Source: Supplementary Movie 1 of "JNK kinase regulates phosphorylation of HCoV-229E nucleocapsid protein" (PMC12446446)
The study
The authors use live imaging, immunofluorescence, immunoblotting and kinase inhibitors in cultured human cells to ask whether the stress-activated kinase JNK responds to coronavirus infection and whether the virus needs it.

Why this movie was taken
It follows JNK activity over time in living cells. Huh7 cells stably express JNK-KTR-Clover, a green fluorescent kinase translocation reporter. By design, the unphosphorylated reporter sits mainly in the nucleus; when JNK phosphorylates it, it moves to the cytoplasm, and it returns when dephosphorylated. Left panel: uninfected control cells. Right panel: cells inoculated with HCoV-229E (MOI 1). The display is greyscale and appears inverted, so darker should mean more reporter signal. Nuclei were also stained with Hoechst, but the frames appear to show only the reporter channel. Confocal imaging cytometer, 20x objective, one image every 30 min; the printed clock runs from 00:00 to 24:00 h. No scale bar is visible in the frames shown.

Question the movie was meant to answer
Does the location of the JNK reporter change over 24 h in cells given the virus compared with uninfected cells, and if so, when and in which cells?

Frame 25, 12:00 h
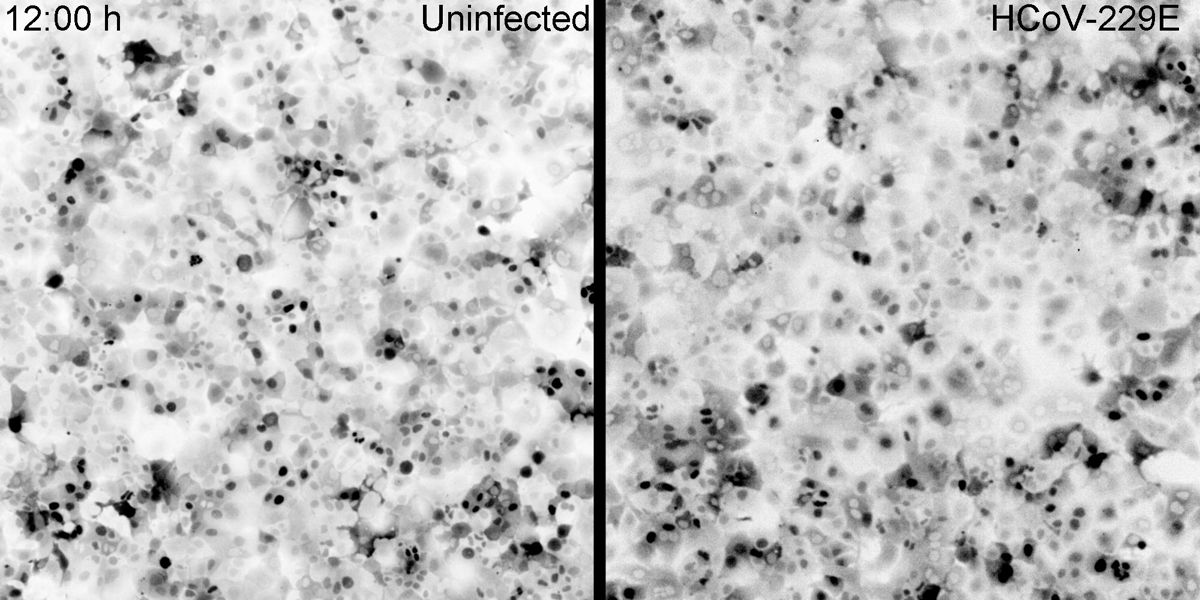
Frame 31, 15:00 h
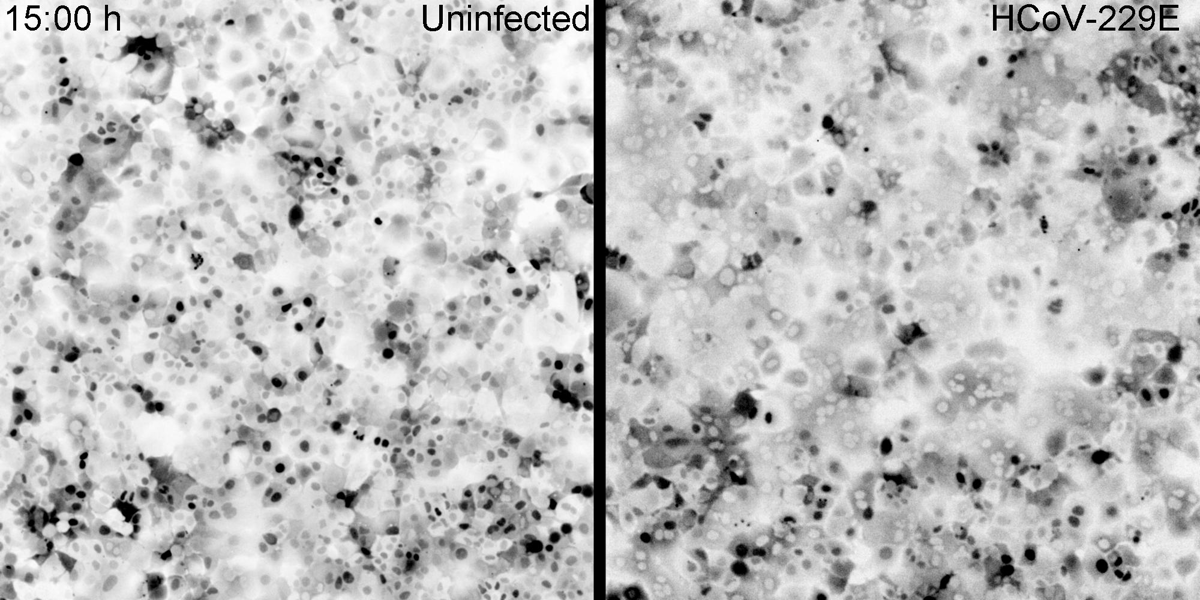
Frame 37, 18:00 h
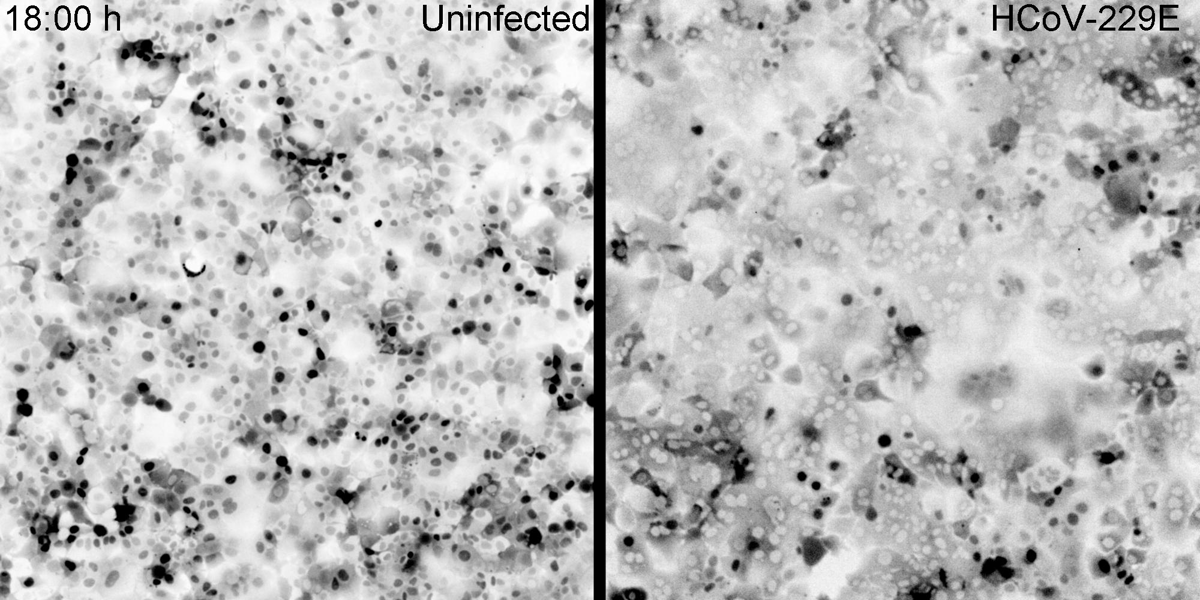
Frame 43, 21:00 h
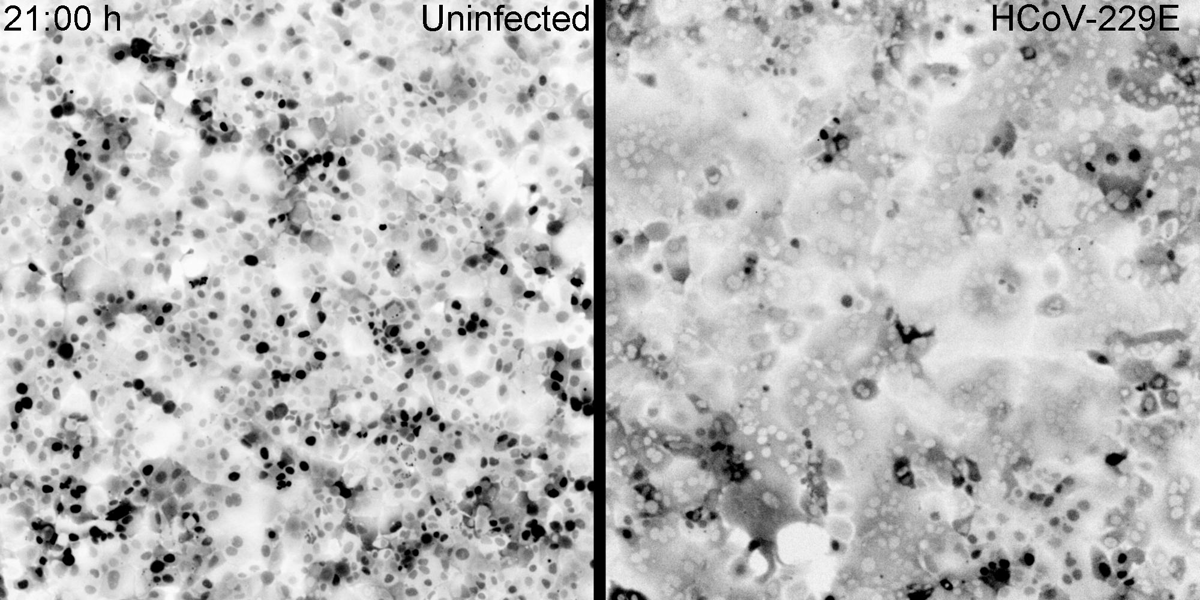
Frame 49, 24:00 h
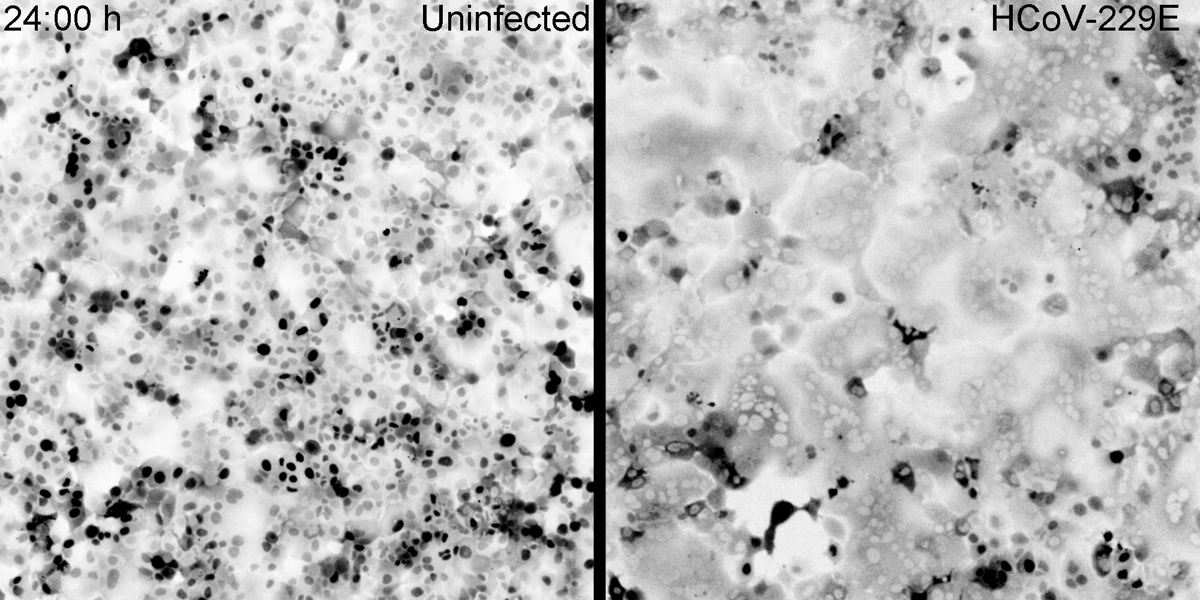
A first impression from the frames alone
About twenty nuclei in one apparent syncytium take the reporter back together within the last hour. Frames (close reading in the notes): the nuclei are pale at 23:00 h and filled by 24:00 h, with nuclear signal roughly doubling while the regional total barely changes, so the reporter is relocated and not newly made. Nearby sheets stay pale. Established: KTR reimport needs dephosphorylation plus working nuclear import. Inference: a shared cytoplasm could switch JNK off as one unit, making the syncytium a single signalling compartment. Failed nuclear export, loss of ATP or a leaky nuclear envelope before death could look the same. It goes against the one-way population trend and the background does not explain it.

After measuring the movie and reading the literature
A virus-fused cell refills its nuclei almost together
In one apparent giant cell in a coronavirus-infected culture, all 14 tracked nuclei switched within about an hour from excluding a stress-kinase reporter to being full of it, while the neighbouring fused sheet did not change; the movie cannot tell whether the kinase switched off or nuclear export failed.

This is one event in one movie, and the tests that would name its cause (phospho-JNK, a JNK-independent cargo, a membrane dye, frames beyond 24 h) do not exist here.

Infected Huh7 cultures fuse into sheets whose nuclei turn pale as the JNK reporter moves into the cytoplasm. The first reader saw one crowded group at the upper right edge refill at the very end. The pixels bear this out. In 14 hand-tracked nuclei, mean signal rises from 51 at 22:30 to 64, 118 and 134, while cytoplasm between them falls from 99 to 94, 69 and 68. None of 14 exceeds its cytoplasm at 23:00; all 14 do at 23:30. An automatic tracker agrees for 12 of 13. Wider regional means change by between +1% and -6%, so reporter mainly moved; the tight hull around the nuclei does gain 29%, so the reader's conservation claim depends on the area chosen.

Two corrections. The change begins by 23:00, and in that first step lower nuclei lead (rank correlation 0.92, chosen after looking); the gradient is gone over the whole interval. I counted 14 nuclei, not twenty.

Artefacts do not explain it easily. Display and position are steady, the neighbouring sheet stays pale-nucleated, and refilled nuclei are sharp and exceed earlier local cytoplasm 1.5-fold. Against this, sharpness dips locally at 23:00-23:30, and another group flips and returns while blurred, so focus keeps a small probability. I see no match in the uninfected half, but my automatic scans do not prove rarity: one ties elsewhere, another has a high false rate.

Cause is inference. Leak or energy loss alone should equalise the compartments; here nuclei reach twofold excess. Dephosphorylation would do this, as the reporter is designed to return. Failed export or cleavage in a dying syncytium would too: spike syncytia activate caspases, and loss of an export signal traps another protein in nuclei. Five of five isolated nuclei had not shrunk, which argues against late death but not early death. The paper's bulk blots show p-JNK still rising at 24 h, which does not favour shut-off but cannot resolve one syncytium.

The paper reports export in syncytia and progressive activation; Figs 1-3, the supplement and the passages read show no return. Sensor return after kinase inhibition is known in single cells. What remains new is a single return in one apparent syncytium. That it happened is solid; that JNK switched off, or that syncytia are single signalling compartments, is untested.

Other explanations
1. Export failure, or cleavage of the reporter's export signal, at onset of death (about 36%). For: late infection; caspase removal of an export signal traps AMPK-alpha1 in nuclei (PMC9108549); spike syncytia activate caspases, lose ATP and rupture (PMC8384103). Against: no blebbing, loss or nuclear shrinkage by f49. A sheet at about (755,405) beside a collapsing mass kept pale nuclei, so refilling is not a general prelude to collapse. Early death before shape change is not excluded.
2. Leaky nuclear envelope or ATP/Ran loss alone (about 6%). For: early leakiness in apoptosis (PMC7184752). Against: predicts N/C near 1 unless the reporter binds chromatin.
3. Fusion with a cell of low JNK or high phosphatase activity (about 6%). For: paler and darker neighbours appear to merge at f44-47. Against: dilution alone does not fill nuclei; it may be a trigger of JNK shut-off rather than a rival.
4. Focus or height change (about 8%). For: Event B flips with blur and returns; local sharpness dips at f47-48. Against: refilled nuclei are sharp, in matching positions, and exceed earlier local cytoplasm about 1.5-fold.
5. Display scaling or spliced frames (below 2%): local change with flat panel statistics.

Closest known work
Nearest: PMC12446446 (source; opened in passages): same cells and reporter, reports export in syncytia; what is left as new is one return event, 14/14 tracked nuclei.
- PMC7723811 (opened in passages): an ERK relocation sensor returns rapidly to the nucleus after kinase inhibition in single cells. Same principle; different sensor, drug, no virus or syncytium.
- PMC8384103 (opened): spike syncytia die by caspase-9/GSDME with ATP loss; no transport or kinase readout.
- PMC7184752 (opened in passages): nuclear-envelope leakiness and transport-factor redistribution in apoptosis; no syncytia or KTR.
- PMC9108549 (opened in passages): caspase removes an NES, causing nuclear retention; other protein.
- PMC5870581 (opened in passages): IBV activates JNK, bulk assays; no single-cell reversal found.
- PMC8302681 (abstract opening only): YAP1 leaves nuclei after VSV-G fusion; opposite direction.
Ten searches found no report of KTR return across a syncytium. That is a limited search of titles and abstracts.

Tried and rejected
- Display-scaling jump: panel statistics flat. Drift: within about 1 px from f46.
- First polarity scan missed the event because its bins left out the right edge; rebuilt.
- Frame-49 masks applied backwards misplaced moving nuclei; replaced by hand-placed nuclei.
- First background value used a hole that was not empty (64); its background-subtracted numbers in a check are discarded; palest pixels are 14-15.
- Pale-to-dark tally of a check failed its positive control.
- Tracker of a check passes its positive control (12/13) but has a high false rate (138/227 uninfected), so it gives no rarity claim.
- Event B as a replicate: rejected, sharpness fell 4.18 to 2.70 while a reference stayed near 6.
- Group near (1035,185) already has nuclei darker than cytoplasm; no reversal seen.

